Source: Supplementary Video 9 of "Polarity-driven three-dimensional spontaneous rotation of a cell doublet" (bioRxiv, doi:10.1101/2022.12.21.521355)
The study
The authors grow pairs of MDCK II epithelial cells (doublets) inside a thin layer of Matrigel close to the coverslip, film them live in 3D, and ask how forces made in the cell cortex relate to the movement and shape of the pair. They combine imaging, mechanical and drug perturbations, and physical simulations.

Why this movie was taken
It is a drug test of the role of myosin. A doublet is filmed before, during and after treatment with blebbistatin, a myosin inhibitor. The legend puts drug addition at 01:00. The Methods give 10 µM for 1 hour, then three washes with fresh medium and further imaging; the exact washout time on this clock is not stated. Green is E-cadherin-mNG, marking cell-cell junctions; grey is MRLC-KO1, marking myosin (regulatory light chain). Single panel. The printed clock is hh:mm, from 00:00 to 06:00; the frame interval is not stated for this movie. Scale bar 5 µm.

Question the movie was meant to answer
Does inhibiting myosin, and then removing the inhibitor, change the movement of the doublet or the shape of the contact between its cells, and if so how?

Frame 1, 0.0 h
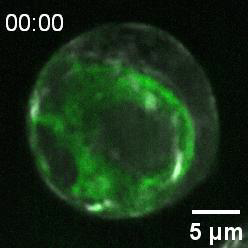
Two MDCK cells share one E-cadherin contact, enclosed by a nearly spherical outer surface about 20 µm across that faces Matrigel. Beneath each membrane, myosin II pulls on actin. Cortical tension rounds the pair, while E-cadherin holds the cells together and transmits force between them. In other work, small MDCK groups in Matrigel often rotate, which requires cortical forces to be unevenly distributed and transmitted to the matrix. Blebbistatin blocks myosin's motor activity without removing the protein, so it can test whether contraction drives motion, bends the contact, or both. Washout then asks whether either recovers.

Before drug, the doublet is compact and its contact is far from a flat, edge-on disc: E-cadherin forms a strong arc along one side and continues into a broad, irregular sheet, probably because a curved or tilted contact is seen partly face-on. Myosin is also uneven. The outer cortex carries only a thin MRLC line, but bright patches sit at two places on the surface, one where an E-cadherin strand reaches it, and another lies inside the arc. Such patches could pull locally and bend the contact, though one frame cannot show force or rotation. The dark, E-cadherin-poor areas may be nuclei or cytoplasm; a fluid-filled space is also possible.

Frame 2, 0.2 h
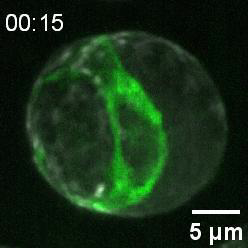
The doublet is moving before any drug arrives: within 15 minutes its contact is presented quite differently, while the outer surface stays almost spherical and about 20 µm across. The broad E-cadherin sheet has resolved into two bands, one nearly straight and one bowed, that meet near both ends and span the pair. The E-cadherin-poor area between them is about as long as before but roughly half as wide, as expected if a curved contact has turned from a more face-on to a more edge-on view. Rotation of the whole pair is therefore the likeliest explanation, though remodelling of the contact or a change in focal level could contribute.

The contact still does not look like a flat disc; one cell probably bulges into the other. The bright myosin inside the former arc is no longer visible there, while MRLC remains concentrated near one end of the contact, where uneven cortical pulling could help drive the turn.

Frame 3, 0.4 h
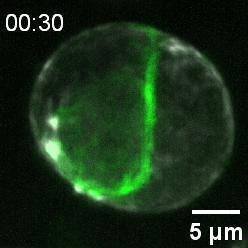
The doublet keeps turning before the drug, with myosin still active: in another 15 minutes the two E-cadherin bands have given way to one J-shaped contact, while the outer surface stays rounded and about 20 µm across. So large a change of view without a change in overall form fits rotation of the whole pair, with some reshaping of the contact possible. The junction runs straight across much of the pair, then hooks along the outer surface of one cell. The faint E-cadherin beside it is probably contact tilted away from edge-on, so the bend belongs to a strongly curved 3D surface.

Myosin now sits in bright cortical clusters where the hooked junction follows the surface, and in a weaker patch on the other cell, just beside the contact's opposite end. If each cell carries such an off-centre cluster, their pulls could form a turning couple and also bend the contact, but that link is still a guess here.

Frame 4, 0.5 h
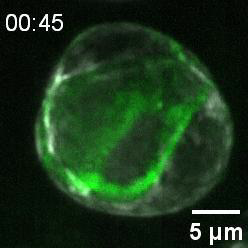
The doublet is still turning while its myosin is active, and this interval gives the clearest sign that the whole pair moves as a unit. The straight stretch of E-cadherin contact has tilted clockwise by about 30°, and the myosin patch beside its end has travelled clockwise along the surface by roughly 50°, staying next to that junction end. A contact merely bending in place would not carry the cortical patch with it. The unequal angles, plus newly visible E-cadherin bands, suggest the pair is also tilting out of plane or reshaping.

The outer surface is no longer as round: a lobe bulges beyond a shallow indentation. Bright MRLC sits at the indentation and extends inward as a faint line, and the former compact clusters now look more like a band along the adjoining surface. Myosin probably tightens the cortex there, although a newly exposed groove between the two cells could look similar. The strongly hooked contact persists.

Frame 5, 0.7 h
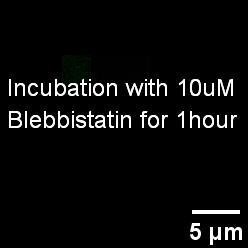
The doublet is now to be exposed to 10 µM blebbistatin for an hour, but a text card replaces the cells here, so the movie shows nothing of their response at this point. The last pre-drug view, at 00:45 on the movie clock, remains the baseline: a turning pair with a strongly hooked E-cadherin contact and uneven cortical MRLC.

Blebbistatin is known to hold myosin II heads in a state that binds actin only weakly, so cortical tension should fall within minutes. The light chain stays on the motor, so MRLC signal could persist without contraction, although clusters that depend on contractile flow may disperse. If myosin pulling both turns the pair and bends the contact, the doublet should stall and the contact straighten. If the motion depends mainly on actin-driven protrusions, turning could continue. The first view of the treated cells will help separate these.

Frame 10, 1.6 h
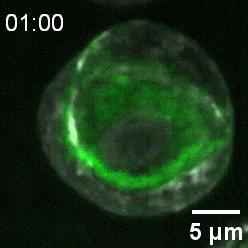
At the first drug-phase view, the doublet is still turning and its contact has not flattened, so it looks much as it did before drug. The contact has swung clockwise by roughly 35–40° since 00:45, as far as in a pre-drug step. The printed clock reads 01:00, the stated time of drug addition, and has advanced only its usual 15 minutes across the incubation card, so blebbistatin has probably had little time to act.

The pair stays rounded and about 20 µm across. E-cadherin forms a deep bowl around one cell, leaving its neighbour as a crescent outside it. The dark, round area within the bowl, about 7 µm wide, is probably a nucleus. MRLC is concentrated along one flank of the contact and where the junction reaches the surface, with patchier signal in the crescent cell. Clusters this bright resemble those before drug, although MRLC shows where myosin is, not whether it is pulling.

This view therefore serves better as a last baseline than as a test of inhibition; if some myosin is already inhibited, neither turning nor curvature has yet responded visibly.

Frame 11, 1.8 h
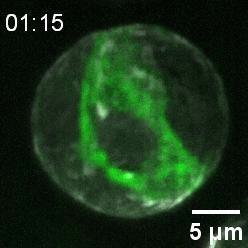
The doublet is still turning 15 minutes into the drug phase, while its surface has relaxed into a rounder outline. Both ends of the contact have moved clockwise along the surface, one by roughly 15–20° and the other by about 30°, comparable to pre-drug steps. The presumed nucleus has hardly moved within the pair, so tilt or reshaping must accompany this turn. Weaker local contraction could let the surface round up, but rotation has not yet visibly slowed.

The contact has changed: its smooth bowl is now a narrower, kinked pocket, with E-cadherin on both sides of the nucleus. Slackening of the junction could produce this, though out-of-plane tilt would also expose new parts of a curved contact. It has not flattened.

The strong MRLC streak along the contact's flank has shrunk to a short, bright spot beside the nucleus with a fainter strand above it, and the shallow indentation near the other junctional patch is gone. MRLC forms a thin line around most of the cortex, yet stays enriched where the contact meets the surface. Myosin has therefore redistributed rather than dispersed completely.

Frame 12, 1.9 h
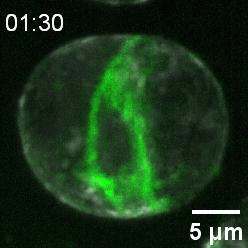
Blebbistatin has not stalled the doublet by 01:30: the pair turns clockwise by another 20–25°, at about 100° per hour. Both ends of the contact, and the MRLC at the lower one, have moved together by similar amounts, which fits rotation of the whole pair better than bending of the contact alone.

The pair has lengthened across its contact to about 22 by 20 µm, with the cells bulging more evenly to either side. Lower cortical tension could allow this, as could a changed view. E-cadherin still forms two bands that meet near one end, so the contact has straightened along its flanks but has not become a single flat sheet.

The space between the bands has narrowed to about 4 µm, making my nuclear identification less secure; it could be a pocket of one cell. The bright MRLC spot beside it is gone and the junctional patch is weaker. Myosin clusters are thus fading while the pair still turns, as expected if inhibition is taking hold gradually or if turning does not stop as soon as clusters weaken.

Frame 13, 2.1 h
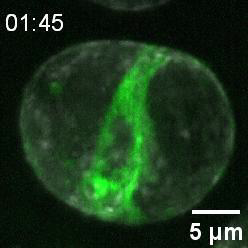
Under blebbistatin, the doublet is now turning more slowly, and its two cells still move together. Both ends of the contact, and the MRLC spot where it meets the outer surface, have moved clockwise, and the contact pattern as a whole has turned by roughly 15–20°, against about 25° in the previous step. This supports slowing rather than arrest, though passive relaxation could also carry the contact this far.

The contact is becoming simpler. Its two E-cadherin bands have merged along the upper half into one thick, gently curved band across the pair, and the pocket below has narrowed to about 2–3 µm. The pocket is therefore unlikely to be a whole nucleus in section. With less myosin tension to bend it, the interface probably relaxes toward a flatter sheet, although tilt toward edge-on would look similar. The cells remain spread to either side, about 23 by 20 µm, and MRLC persists as small junctional spots and a thin cortical line.

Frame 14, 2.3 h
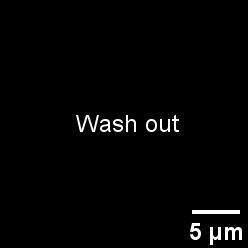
Blebbistatin is now being washed out, but a text card replaces the cells, so the movie shows no response yet. The comparison point is the last drug view, at 01:45: a smooth doublet turning only slowly, with a simpler, gently curved E-cadherin contact, a remaining pocket near one end, and MRLC reduced to small junctional spots and a thin cortical line.

Blebbistatin binds myosin II reversibly, so as it diffuses out of the cells and Matrigel, the motors should be able to pull on actin again without new protein being made. Recovery may lag if the gel retains drug or if myosin clusters must reassemble. If contraction drives both behaviours, MRLC should become patchy again, the contact should bend and larger turns should resume. If the contact bends without turning, or the reverse, the two would be separable. Continued slow movement with a flat contact would instead suggest incomplete washout or lasting damage.

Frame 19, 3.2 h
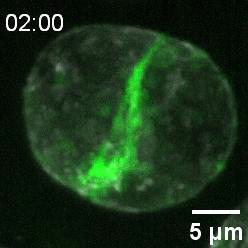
At the start of washout, the doublet still looks drug-relaxed and is turning slowly rather than standing still. It keeps the broad, smooth outline of the last treated view, about 23 by 20 µm, with a cell bulging to either side of the contact. The printed clock reads 02:00, only 15 minutes after that view, and over this step the contact has turned clockwise by about 10°, less than in any drug-phase step. Blebbistatin is probably still leaving the gel and cells, so this remaining motion is better read as continued slowing than as recovery.

E-cadherin now forms one gently bent band across most of the pair, the simplest contact so far, so relaxation seems to have continued. Near one end the former pocket is only about 1–2 µm wide, and a dense E-cadherin patch lies beside it. This could be folded or tilted contact, or junctional material gathering as tension falls.

MRLC remains a thin cortical line, with small grains around that patch and scattered inside both cells. These grains could be early reassembly or leftovers of dispersed clusters; large cortical clusters have not returned.

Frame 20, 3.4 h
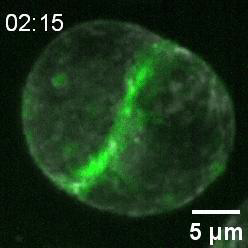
The doublet keeps turning slowly early in washout, without resuming large turns, and its contact is still straightening. The line of the contact has swung clockwise by about 6–7° and the pair's long axis has turned the same way, so at least part of this is slow rotation of the whole pair. The junction ends moved unequally, and an E-cadherin spot on one cell's outer edge barely moved, so some remodelling or tilt accompanies it.

The irregular E-cadherin patch and small pocket have resolved into a thick band aligned with the rest of the junction, leaving one shallow S-curve across the pair. This favours a folded or tilted contact over gathered junctional material, although a slight tilt could also hide the pocket.

Shallow indentations now mark both places where the contact meets the surface, and each has MRLC at or near it. Each cell may be rounding up as cortical tension begins to return, but a more edge-on view would reveal the same groove. The scattered MRLC grains are fewer, with one spot on the contact, so myosin may be regrouping; strong cortical clusters are still absent.

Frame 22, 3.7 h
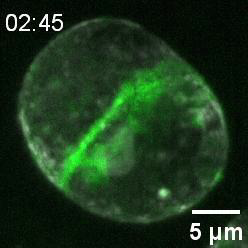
Myosin is regrouping at the cortex during washout, and the contact is bending again while the doublet goes on turning slowly. MRLC has strengthened along the surface of each cell near opposite ends of the contact, an arrangement like the off-centre pre-drug clusters. If contractility is recovering, these two regions could again pull as a couple. Over 30 minutes the contact and the pair's long axis have both turned clockwise by about 15°, which fits rotation of the whole pair at an unchanged, slow pace. The contact's ends moved unequally, and the E-cadherin spot on the outer edge hardly followed, so reshaping or tilt contributes.

The shallow S has become a thin, straight stretch with a sharp bend near one end. Beside its other end, an E-cadherin branch has become clearer. The smooth, sharply bounded, MRLC-containing body next to it, about 4–5 µm across, lies inside one cell and is probably its nucleus. The branch is probably a fold or tilted part of the contact. The bright spot deep in one cell carries both markers and may be a vesicle.

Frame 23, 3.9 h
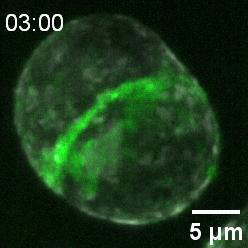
The contact is bowing more strongly during washout, while the pair as a whole has turned by only about 5–10°. The straight stretch with its sharp bend has become a smoother arc, its middle displaced by about 1–2 µm into one cell, so the neighbour now bulges into it. That change of form is larger than the small clockwise turn shared by the contact and the pair's long axis, and the E-cadherin spot on the outer edge has moved less than 1 µm, so reshaping dominates this step. Some tilt is likely, because the E-cadherin branch beside the contact has broadened and shifted.

The two off-centre MRLC regions did not persist as a possible couple: one has faded to a thin line and the other is weaker. MRLC is instead stronger along the bulging cell's outer surface, away from the contact. If contractility is returning, unequal cortical tension could push this cell into its neighbour, so the contact may regain curvature without faster turning. The presumed vesicle is no longer visible in this view.

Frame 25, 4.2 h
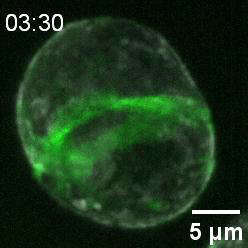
The doublet keeps turning slowly during washout, and its pace has not picked up. The contact has swung about 15–20° clockwise over 30 minutes, roughly 8–9° per 15 minutes, the same as in the preceding steps. Both junction ends have moved that way. The pair's long axis turned less, and the E-cadherin spot on the outer edge has barely followed, so this is not a simple in-plane turn; tilt or reshaping must contribute.

The contact stays strongly curved, its middle still about 3.5 µm off the line between its ends. A second, broader E-cadherin band now runs beside the main arc, with a gap about 2 µm wide between them, much like the two-band view before the drug. This probably shows a bowl-shaped contact tilting into view, with one cell still bulging into the other.

MRLC has faded along the bulging cell's outer surface, which weakens my idea that tension there maintains the bend. A bright spot rich in E-cadherin now sits in a small notch at one junction end, with two MRLC grains nearby. Contractility may be returning there, but the pair turns far more slowly than before the drug.

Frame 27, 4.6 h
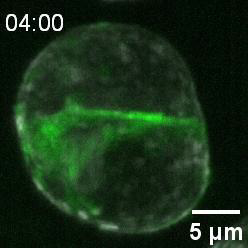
Myosin is gathering again where one cell's outer cortex approaches the contact, and the bend of the contact is becoming concentrated there as the doublet keeps turning slowly. The grains near that surface have given way to bright, elongated MRLC streaks lying along it, with another patch at the nearest junction end. These clusters are about as strong as those at 02:45, though still short of the pre-drug peak, and suggest contractile cortex is reassembling, though signal alone cannot prove pulling.

The arc has separated into a thin, straight E-cadherin stretch across most of the pair and a broad sheet that turns away from it, ending beside the streaks. A short spur marks the bend. The pattern recalls the pre-drug hooked contact, but the main line is straighter than at 03:30, so overall curvature is not clearly increasing, and tilt probably reveals part of the sheet.

The contact has swung roughly 10–15° clockwise in 30 minutes, and the pair's long axis by a little less. Turning therefore continues without accelerating, and reshaping still contributes.

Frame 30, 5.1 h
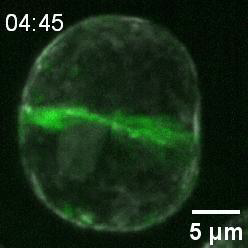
The bend in the contact has largely opened out while the doublet keeps turning at its slow pace. The broad E-cadherin sheet beside the hook shrank stepwise over 45 minutes from about 8 µm deep to a band 2–3 µm thick, leaving a shallow S across the pair, whose middle lies only about 1 µm off the line between its ends. The contact has turned clockwise by roughly 15–20° and the pair's long axis by about 30°, so in-plane turning has not stopped. The pair is now about 23 by 20 µm, with two similar halves. Either the interface relaxed, or the doublet rolled so that its contact lies more edge-on; the gradual narrowing fits both.

The strong MRLC streaks disappeared within the first 15 minutes, so that reassembly was brief. MRLC now lines the cortex thinly, with modest enrichment at or near both junction ends and along one flank. The bend goes on opening after the streaks are gone, which fits myosin maintaining curvature, but tilt could hide both. Turning went on without the streaks, so they are not needed for this slow motion.

The smooth, MRLC-containing body inside one cell still lacks an E-cadherin border, as expected for a nucleus.

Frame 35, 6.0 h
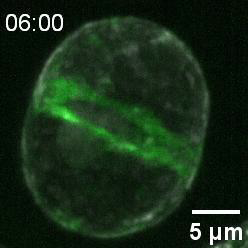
The doublet's slow clockwise turn continues but fades almost to a halt by the last views. The contact and the pair's long axis have swung together by roughly 15–20°, a good sign that the cells move as a unit, while E-cadherin on the outer edge has not clearly followed. Nearly all of this came in the first 45 minutes; in the final half hour the pair turns only about 3°, and successive views are almost the same.

The contact has meanwhile opened from the shallow S into two nearly parallel E-cadherin bands that meet toward both ends, about 3 µm apart, much like the pre-drug two-band view. The pair has probably also rolled a little out of plane. If this is a projection, a tilted disc with an E-cadherin-rich rim would look the same, so the bands do not prove renewed curvature.

MRLC near the junction ends weakened by 05:15, leaving thin, shifting cortical streaks. Both markers are about a quarter dimmer than two hours earlier, probably from bleaching, so faint clusters could be missed. Lasting clusters have not returned, and contractile organisation probably remains at best partly restored. Four hours after washout, fast turning has not come back: the slowing that began under blebbistatin has only continued.

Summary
Two MDCK cells adhere through E-cadherin while myosin II tenses each cortex. Before the drug (00:00–00:45) the nearly spherical, 20 µm pair turned strongly: the contact's view changed at each step, and by 00:45 it and a nearby myosin patch had moved clockwise by about 30° and 50°. The contact was bowed or hooked, with bright MRLC clusters near its ends.

At 01:00 the pair still looked pre-drug. Through 01:45, clusters faded to small spots and a thin cortical line, the contact simplified, and the pair lengthened to about 23 by 20 µm. In-plane turning stayed near 25° per 15 minutes until 01:30, then fell to about 17°, and to about 9° by 02:00.

After the washout card, turning went on without a clear stop or restart, at about 30° per hour from 02:00 to 04:00, 20° from 04:00 to 05:00 and under 10° in the last hour. Contact and long axis turned together by about 90–100° over these four hours. The contact bowed by 03:00, its middle about 3.5 µm off the line between its ends, stayed so until 03:45, and flattened to about 1 µm by 04:45. MRLC clusters reappeared briefly at 02:45 and 03:45–04:00.

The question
Partly. During blebbistatin, turning slows, MRLC clusters fade and the hooked contact becomes a gentler band (compare 00:00–00:45 with 01:30–02:15). After washout, curvature and clusters return only for a time. Turning does not visibly recover: a complete stop is not seen, nor any speed-up after washout. In the study's untreated movie with the same markers (Supplementary Video 7), four doublet contacts swung at about 110–145° per hour in plane for 90 minutes, so the slow motion here is not normal. The slowing supports a role for myosin in turning, most simply because uneven cortical tension helps turn the pair and bends its contact. Without recovery, though, lasting damage or fading health could explain it as well. Blebbistatin becomes toxic under light below 500 nm and is hard to wash out fully (PMC4886532); the excitation used here is not stated. One view cannot separate bending from tilt or measure turns out of the image plane, so a 3D measurement could still show a stop or restart. There is one doublet and no vehicle control within this movie.

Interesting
The contact bowed and flattened after washout while turning only declined. Curvature in this view and turning speed may therefore be separable. Confidence is low to moderate, since tilt could mimic bowing. Measuring contact shape and rotation in 3D after washout, with and without cutting the returning myosin clusters by laser, would test this.

The contact appears as two E-cadherin bands meeting toward both ends at 00:15 and again at 06:00. This could be a bowl, an E-cadherin-rich rim, or an early lumen between the cells. The pattern is clear, its meaning is not. 3D reconstruction with a podocalyxin marker would distinguish these.

From 02:00 to 03:30 an E-cadherin spot on one cell's outer edge, far from the contact, stayed almost still while the contact turned by about 45°. It could be a cluster held by the matrix while the rest of the cell moves, or lie near an axis of tilt. Similar spots later in the movie may not be the same one. Photoconverting E-cadherin there, with actin and integrin markers, would show whether it persists and what it binds.

